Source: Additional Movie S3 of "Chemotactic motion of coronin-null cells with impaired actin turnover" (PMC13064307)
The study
The authors film Dictyostelium discoideum cells lacking coronin A, a protein implicated in actin filament disassembly, while they respond to the chemoattractant cAMP, and compare them with wild-type cells.

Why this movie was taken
It is one of three movies of starved, aggregation-competent coronin-null cells (strain HG1569) on glass, stimulated with a micropipette filled with 0.1 mM cAMP. The pipette can be moved to change the gradient; a white dot marks its tip in the fluorescence panels, and the dot is in a different place in the first and last frames. Panels, left to right: bright-field, GFP-actin (green), mRFP-LimEΔ (labelled LimE, red; a marker for filamentous actin), and the merge of the two. GFP-actin also shows the cytoplasmic actin pool. Fluorescence is an average projection of six confocal planes from the bottom to the top of the cells. There are 76 frames, about 3.7 s apart, with the printed clock running from 0.0 to 277.5 s. Scale bar 10 µm.

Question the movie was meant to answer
How do cells without coronin A change shape, direction and actin distribution in response to a cAMP source and to its relocation?

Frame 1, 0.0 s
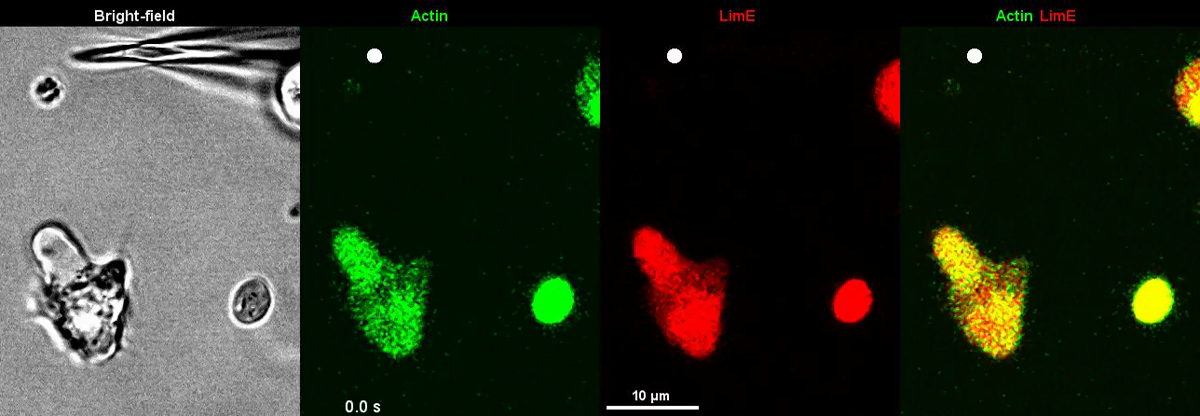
A starved Dictyostelium cell reads a cAMP gradient through surface receptors and, via G proteins, Ras and Arp2/3, builds a branched actin network at its up-gradient side, while myosin II contracts the rear. To keep moving or turn, it must also dismantle old filaments and recycle their subunits. Coronin A is implicated in that disassembly, so the experiment asks whether cells lacking it can still extend toward cAMP, then give up one front and build another when the pipette moves.

At this first time point the main cell is already polarised: it has pushed out a blunt, organelle-free lobe from its granular body, broadly toward the pipette tip almost 20 µm away. Whether cAMP induced this lobe or it was there beforehand, one frame cannot tell. GFP-actin and LimEΔ both fill the lobe, consistent with a filament-rich front. LimEΔ is also close to the display maximum in much of the body, but GFP-actin is about a quarter weaker there than in the lobe, and LimEΔ is especially strong in a patch with little matching GFP-actin, probably unbound probe in the nucleus. Together with the thickness of the body, this makes the LimEΔ signal there poor evidence for filaments persisting away from the front. A second corner facing the source side is weak in both markers. The small, compact, uniformly bright neighbour shows no protrusions and is probably not responding; another cell lies only partly in view.

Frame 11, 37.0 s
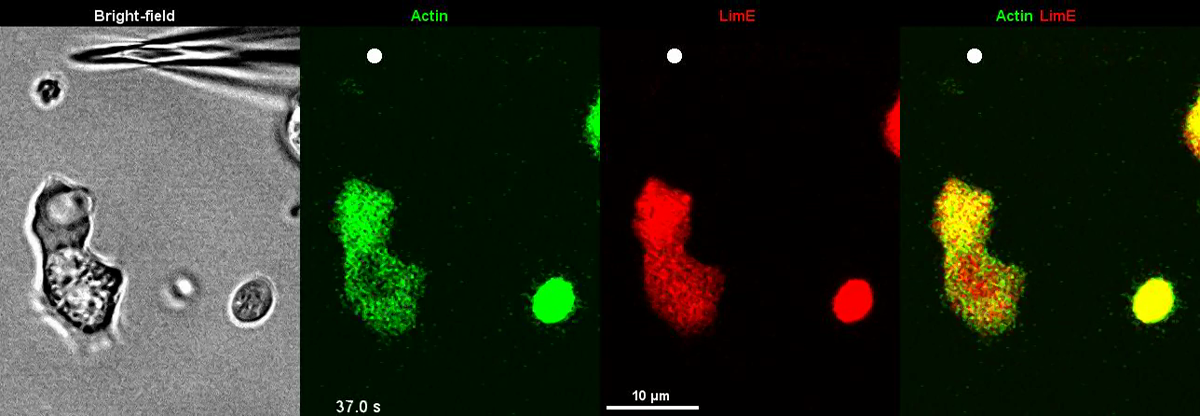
The coronin-null cell advances toward the stationary cAMP source in bursts. Its existing lobe first broadens and fills strongly with LimEΔ. By about 18 s a small, smooth, organelle-free bud has emerged from the tip, and it swells into a wide head over the next 11 s. By 37 s this head is angular, and the front has gained roughly 5 µm while the rear has drawn in by about half that, probably through myosin II contraction.

The new bud and head carry less LimEΔ than the filled lobe before them, and the signal strengthens again by 37 s. At 22 s a sharp boundary separates the smooth bud from the old lobe. That order and that boundary would fit pressure-driven blebbing: in other Dictyostelium blebs, the membrane leaves an old cortex that disintegrates while a new one forms beneath it (PMC9037949). Actin-driven extension of a thin region would also look dimmer in this projection.

LimEΔ has fallen in the body while staying high in the front, so without coronin A this cell still redistributes F-actin or thins its body within tens of seconds. The compact neighbour remains inert.

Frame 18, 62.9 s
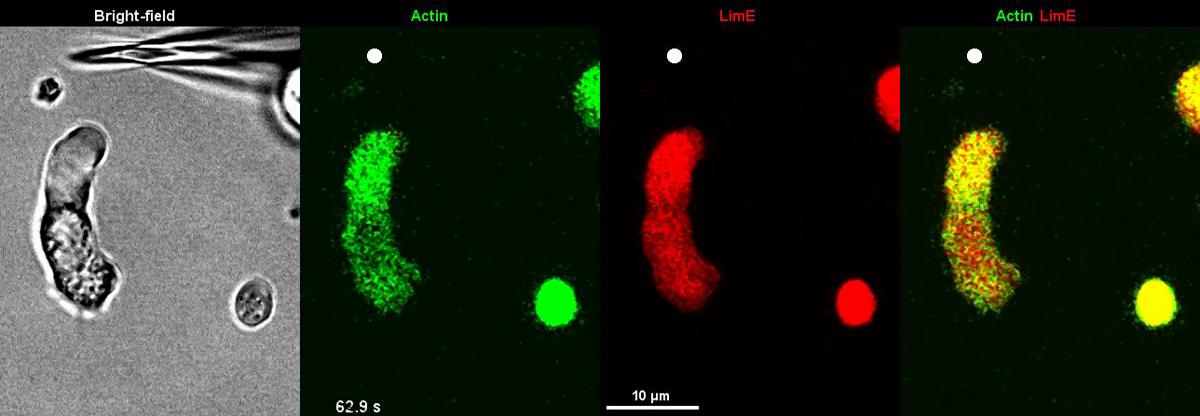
The coronin-null cell replaces its front and turns the old one into body, which requires it to clear or shift F-actin. The lobe that was rich in LimEΔ at 37 s first narrows and pushes out a new tip. By about 52 s that tip has flared into an angular head beyond a narrow neck, while LimEΔ is still raised in the old lobe behind it. By 55–59 s the rounded head is brighter, and the old lobe has dimmed to about body level as granular cytoplasm flows into it. Disassembly within roughly 10–15 s would fit, so turnover here is probably impaired rather than blocked, although thinning or unbound probe could contribute.

The front gains about 5 µm and the rear only about 2 µm, so the cell stretches, suggesting that rear retraction lags protrusion. The front is now about 8 µm from the stationary source, but its newest, dimmer tip curls slightly to one side, so steering is approximate. The compact neighbour remains inert.

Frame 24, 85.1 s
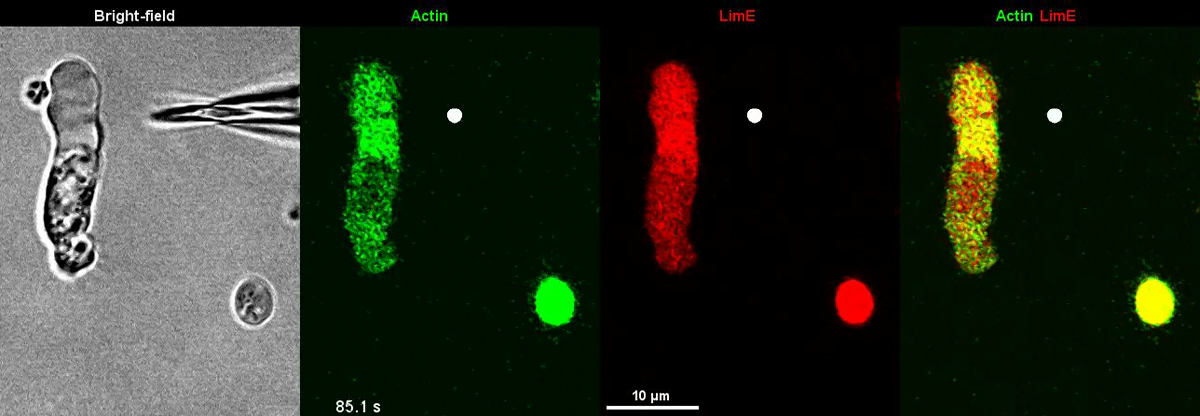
The coronin-null cell repeats its cycle of building a front, pushing beyond it and clearing the network behind, and the source moves before the cell shows any turn. At 66.6 s the head rounds up and fills with LimEΔ and GFP-actin. A dimmer cap then jumps forward about 2 µm and refills by 74 s as advance slows. The sideways curl noted earlier was transient: it merged into this straight-leading head.

The pipette is relocated between 77.7 and 85.1 s, ending about 6 µm from the cell's flank. The cell nevertheless makes another 2–3 µm burst straight ahead, reaching the former source site. Its new tip is dimmer than the LimEΔ-rich zone behind, which is probably leftover front rather than a response to the nearby source. A few seconds is too short to call this a turning defect.

The LimEΔ-rich zone's trailing boundary also advances several micrometres, supporting continued disassembly. The rear now retracts about 4 µm to the front's 7, and the body straightens. The compact neighbour stays inert.

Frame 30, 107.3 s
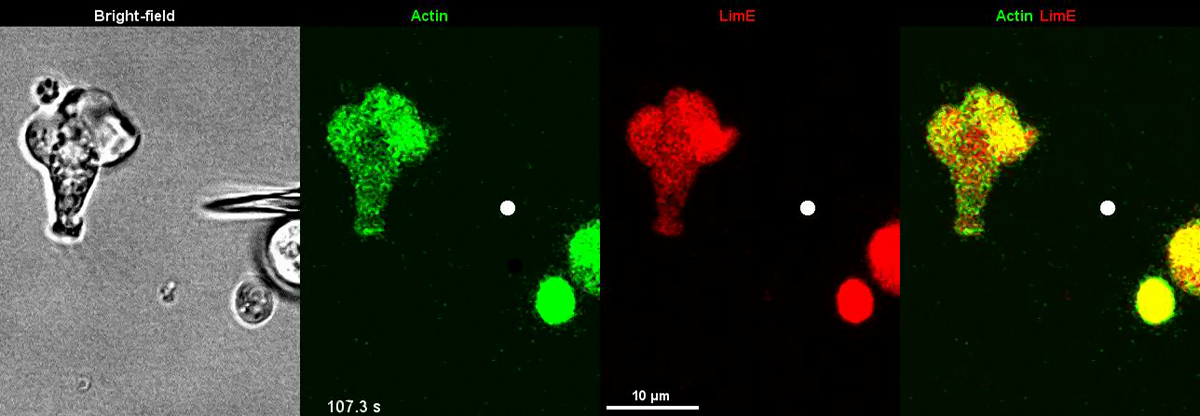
The coronin-null cell abandons its straight-leading front and reorients, but through competing protrusions rather than a clean turn. The LimEΔ-rich zone left behind the tip at 85.1 s fades within about 4–7 s, and the front stalls after another 1–2 µm. Meanwhile the source keeps moving: at 88.8 s it is pulled back to about 15 µm from the cell's flank, at 92.5 s it lies beside the cell's rear, and by 96–100 s it settles to the same side, about 12 µm away. At 96 s, while the source is still settling, a smooth, organelle-free bud swells from the neck on the flank facing away from it; a second follows on the source-facing flank by 99.9 s. Each bulges almost 3 µm within one frame interval of 3.7 s. The old front withdraws about 4 µm and merges into this second lobe.

The source-facing lobe, dim at first, fills with GFP-actin and LimEΔ and points a tip sideways toward the source, while the wrong-side lobe peaks, dims and admits granules. The gradient probably biases which lobe survives more than where lobes start, although the first bud arose while that gradient was changing. Speed and smoothness suggest blebbing, unproven here. The rear narrows and advances about 4 µm, and its contraction could drive cytoplasm into both lobes.

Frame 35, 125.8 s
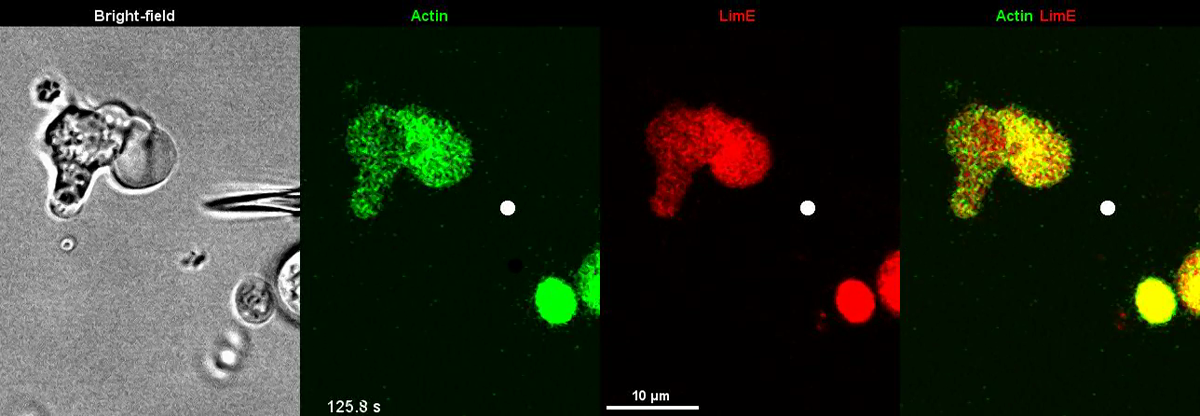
The coronin-null cell now commits to one source-facing front and turns in steps, while the source stays still. The source-facing lobe bulges sideways at 111 s, dim beyond its LimEΔ-rich base, then fills completely and rounds up by 115 s. The wrong-side lobe merges into the granular body, leaving one dominant front.

That front then hesitates. Two small, dimmer buds emerge from it by 118–122 s, and by 126 s the side nearer the source has swollen into a broad, smooth head while the other bud is gone. This supports the gradient selecting among protrusions. A faint arc inside the head, beside its LimEΔ-rich inner zone, could be old cortex left behind by a bleb, though a fold would look similar.

LimEΔ drops in the older lobe within about 4 s, through disassembly, flow or thinning. The front halves its distance to the source, to roughly 6 µm, but the tail shortens only 2–3 µm and keeps its old orientation, so the cell bends: the front reorients before the rear.

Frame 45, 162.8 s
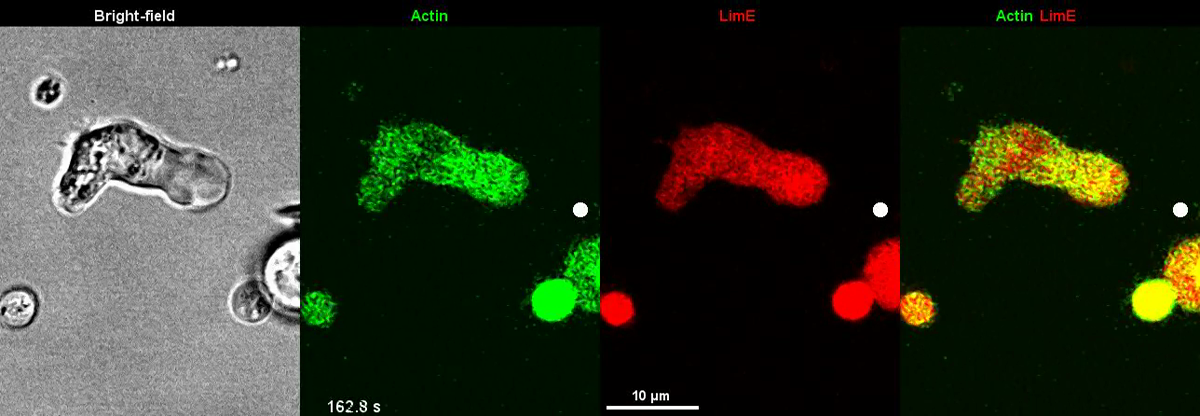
The coronin-null cell chases a retreating source, repeating its cycle of pausing, branching and picking one front. The broad head turns angular by 133 s and gains only about 2 µm. The pipette then moves away about 8 µm in two steps, by 137 s and 141 s, and drifts a further 2 µm by 155 s. At 141 s a smooth bulge swells abruptly from the pipette-side flank of the head, and by 144 s the leading tip has pulled back about 1 µm, leaving two shallow lobes. Between these times LimEΔ falls in the old lobe and rises in the pipette-side one.

A dimmer, tapered tip then leads from the head, whose base stays LimEΔ-rich. Between 148 and 155 s it gains less than 1 µm per frame, slower than the sudden flank lobes, which looks more actin-driven. At 159 s, however, another smooth bud bulges about 2 µm from the pipette-side flank of the tip and merges with it into a rounded, LimEΔ-filled head by 163 s, so both kinds of growth seem to alternate. The region behind dims into a neck. Clearing within roughly 10 s again argues against blocked disassembly, although thinning contributes.

The front gains about 5 µm after the pause, ending about 6 µm from the source. The tail tip barely moves, though the body's back edge withdraws 1–2 µm, leaving fine strands, probably retraction fibres. The cell therefore stays bent and stretched, with rear retraction still lagging.

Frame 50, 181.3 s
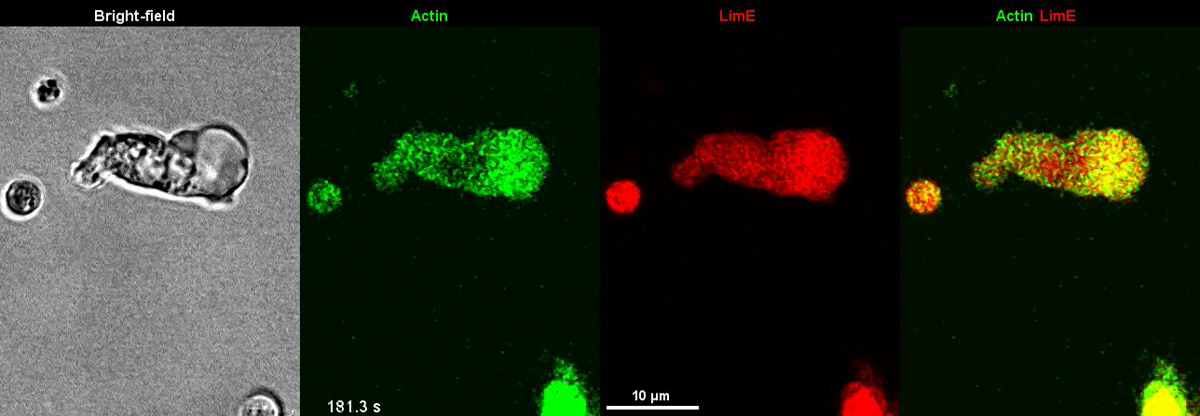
The coronin-null cell straightens as its rear finally catches up and contents pile into its front. The tapered tip extends about 1.5 µm further and stalls by 170 s. Then, between 174 and 178 s, the head swells from roughly 6 to 8 µm wide, mostly on the side away from the still stationary source, leaving only a small corner facing it. LimEΔ becomes more diffuse in the enlarged, organelle-free head, while GFP-actin stays higher there than in the body. A swelling this sudden and poorly aimed suggests pressure-driven bulging, although spreading of the same material would also dilute the signal.

The bent body flattens, the tail narrows and its tip advances 3–4 µm, mostly late, so rear retraction is delayed rather than absent. Myosin II contraction probably drives cytoplasm forward.

At 181 s the tip marker is gone and adjacent cells have shifted abruptly, so the pipette has probably just left the field; no response is readable yet. A rounded cell drifting about 12 µm without changing shape is probably carried by flow.

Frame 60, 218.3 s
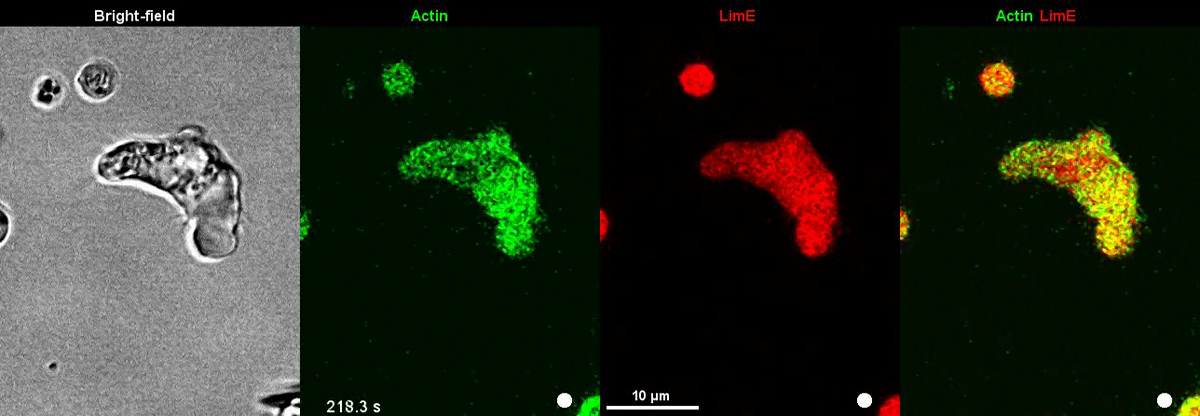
The coronin-null cell makes its sharpest turn so far by dismantling its old head and splitting it into two competing lobes. The tip marker is back by 185 s and settles by 188.7 s about 23 µm to the cell's side, so the pipette was being moved rather than withdrawn. As the source moves, LimEΔ concentrates inside the head, which by 189 s rounds into a bright dome while the cell's projected area drops by about a fifth. Summed fluorescence does not rise, so the cell has probably contracted and thickened there rather than assembled much new actin, though the brightest LimEΔ is clipped.

By 196 s a dimmer, organelle-free margin spreads past the dome on the source-facing side, and granules enter the dome over the next few seconds. A wrong-side lobe buds next, at 203.5 s; by 207 s a larger source-facing lobe has swollen, and LimEΔ in the old dome has fallen. The wrong-side lobe then shrinks to a stub, while the winner turns angular, elongates and swells a smooth new tip. This again suggests that the gradient selects among protrusions, with filaments redistributing within about 10–20 s.

The front gains about 6 µm toward the source and the tail advances about 3 µm while keeping its orientation, so the cell bends again. The unchanged rounded cell drifts passively.

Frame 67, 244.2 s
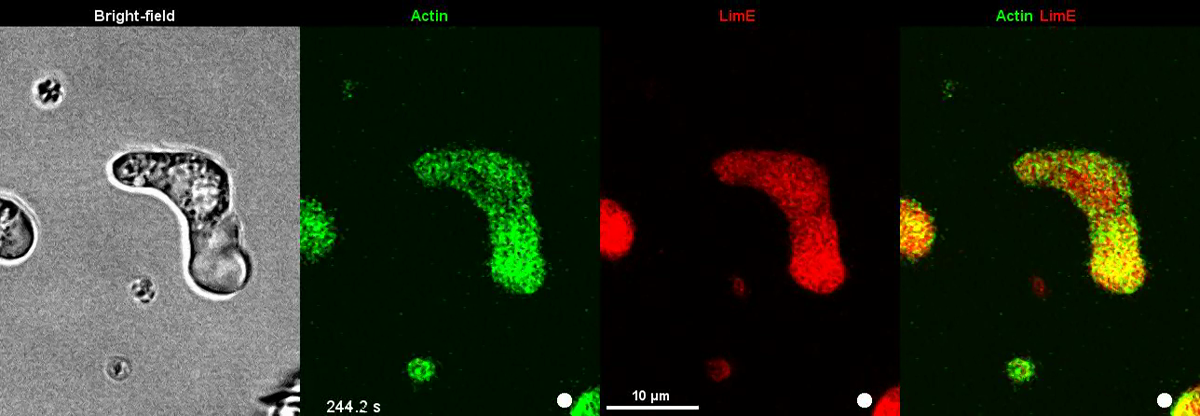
The coronin-null cell consolidates its single source-facing front and feeds the rest of itself around the bend, while the source stays still. The winning lobe advances in pulses: its head broadens sideways at 226 s with little forward gain, and by 229 s LimEΔ concentrates in a wedge beside a dimmer bulge. By 237 s the head has lengthened and filled with LimEΔ. A smooth, rounded head beyond a slight neck follows at 244 s, already rich in both markers; actin may be assembling there, but thickening could also brighten it.

The wrong-side stub lingers until 229 s and is absorbed into the body by 237 s. Granular cytoplasm moves several micrometres round the bend as LimEΔ fades in the body, so loss of coronin A does not prevent front–rear sorting over 20 s.

The front gains about 4 µm, ending roughly 12 µm from the source, against about 1.5 µm for the tail. The tail keeps its old orientation, probably pulled and squeezed along behind the front rather than steered independently.

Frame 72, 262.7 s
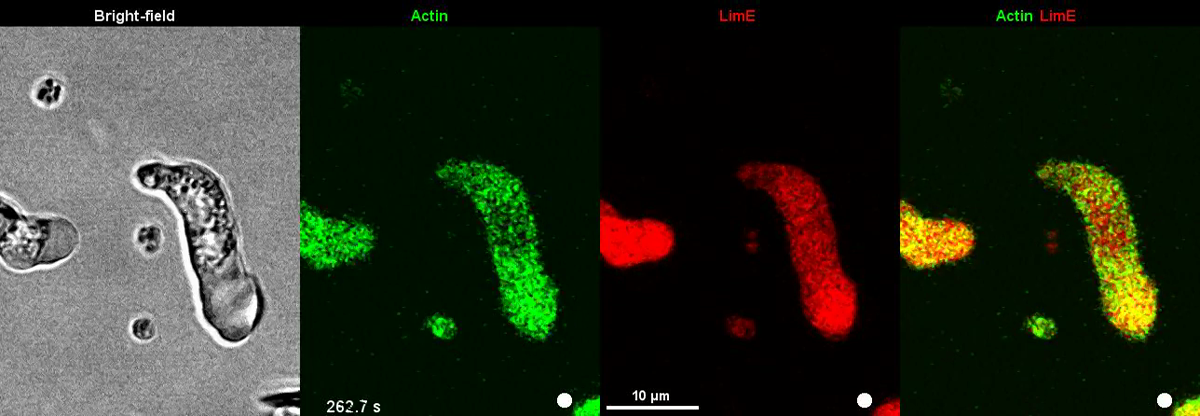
The coronin-null cell now runs toward the stationary source on one front, with no new side lobe, and its rear starts to catch up. Advance is slow until about 252 s, then roughly 1 µm per frame, for a gain of about 5 µm that brings the front to about 7 µm from the source. As the head tapers, LimEΔ evens out along the front half by 255 s. It then concentrates again in a wider, asymmetric head by 263 s, which suggests filament redistribution and reassembly, though swelling also brightens this projection.

Granular cytoplasm follows the old head forward by several micrometres. The tail narrows and advances 2–3 µm, mostly after 255 s, so the bend opens. This again fits delayed myosin II contraction.

A second cell, entering beside it, forms a blunt tip by 255 s and then an organelle-free lobe, gaining about 4 µm. The lobe points partly toward the pipette but more toward the main cell, so pipette cAMP, relayed cAMP or spontaneous protrusion are all possible.

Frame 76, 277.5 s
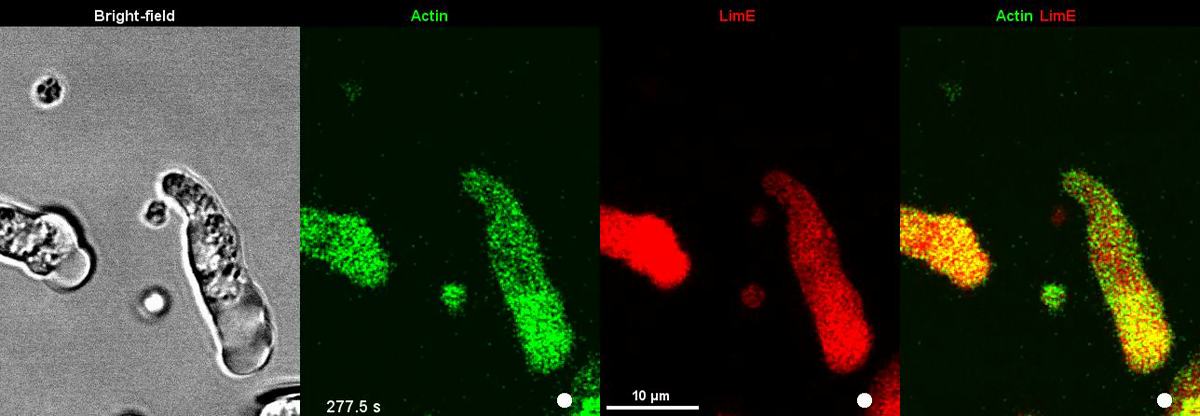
The coronin-null cell ends the movie closing on the stationary source as a nearly straight, polarised cell. Its head first bulges sideways at 266 s on the flank nearer the pipette, with LimEΔ concentrated inside and dimmer at the bulge margin. By 270 s the bulge has merged into one rounded, well-filled head, which then narrows and lengthens into a blunt tip. The front gains about 4 µm, ending 3–4 µm from the source. The tail advances about 3 µm, so the rear now almost keeps pace, probably through myosin II contraction, and granular cytoplasm follows.

The second cell also turns by replacing its front. Granules refill its first lobe by 266 s, a smooth bulge swells from its pipette-side flank by 270 s, and after this head rounds up and takes in granules, a further smooth bud emerges toward the pipette by 277.5 s. The main cell's front now lies in almost the same direction as the pipette, so this turn cannot separate pipette cAMP from a signal sent by the main cell, and the cell's LimEΔ signal is too saturated to reveal filament changes.

Overall, the main cell can reorient without coronin A, through pulsed, competing fronts and delayed rear retraction. Whether its turnover is slower requires the wild-type comparison.

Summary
A starved Dictyostelium cell senses cAMP through surface receptors, builds actin-rich fronts up-gradient and contracts its rear, probably with myosin II. Old filaments must be cleared for a front to advance or move. This coronin-null cell stayed motile and polarised throughout. From 0 to 85 s it advanced in pulses toward the first source, repeatedly swelling a smooth new head beyond a LimEΔ-rich zone that later faded.

Between 78 and 100 s the source was moved in several steps, settling to the cell's side. The cell first continued straight, then formed competing lobes at 96–100 s and kept the source-facing one by 115 s. It followed further moves (137–141 s) with a bent body and lagging tail. After the large relocation (181–189 s), its head contracted into a dome and split by 204–207 s, the source-facing lobe won, and the cell straightened, ending 3–4 µm from the source at 277.5 s. A compact neighbour showed no protrusions until it was displaced at about 181 s; a second cell extended from 255 s and turned roughly sourceward by replacing its front.

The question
The movie answers partly. Essentially one cell shows that, without coronin A, shape changes by pulsed head swelling, splitting and delayed rear retraction. Direction changes by selection among lobes, within about 15–30 s of the source settling (100–115 s; 189–218 s). LimEΔ and GFP-actin are enriched in the front, often strongest just behind a dimmer new tip (85.1 s), and are lower in the rear by the end (277.5 s). Old fronts lose LimEΔ within about 5–20 s, so filament clearing is not abolished. Thickness, clipping and unbound probe, including a LimEΔ patch that is probably nuclear, confound this projection. In the companion wild-type movie S1, cells advance with thin, ragged, spiky fronts and narrow LimEΔ rims, without a comparably long organelle-free zone. The shape of the front therefore differs, but with different imaging and few cells, the movies cannot show whether turnover or turning is slowed. Other work reports normal cAMP chemotaxis in coronin A-null cells pulsed with cAMP (reviewed in PMC7073074).

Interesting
1. Smooth heads and flank lobes appear suddenly, some bulging 2–3 µm within 3.7 s, with LimEΔ dim and then rising (18–37 s, 96–107 s). This suggests blebbing followed by cortex rebuilding. Moderate confidence; thin new regions also look dim. In companion movie S6, coronin-null cells treated with a blebbistatin derivative still turn, with competing lobes and large organelle-free zones, so myosin II pressure is probably not essential for these. Fast single-plane imaging with a membrane marker, before and after that drug, would show whether the sudden round bulges are.

2. Lobes also form on the side facing away from the source, then disappear (96–115 s, 204–237 s). The gradient may bias lobe survival more than initiation. Moderate confidence, from two clear episodes in one cell, the first while the pipette was still settling; coronin-null cells in companion movie S4 also protrude in several directions before one lobe wins. Ras or PIP3 reporters during many controlled relocations, including uniform cAMP, would show whether signalling precedes each lobe.

3. The front holds an organelle-free zone about 8–10 µm long, filled with LimEΔ and GFP-actin and sharply bounded from granular cytoplasm (85.1 s, 277.5 s). A dense filament meshwork could exclude organelles, perhaps enlarged by slow disassembly; the wild-type movie shows no zone of this size. The zone is clear; the cause is uncertain. Measuring it in matched wild-type and rescued cells, with photobleaching and latrunculin, would test this.

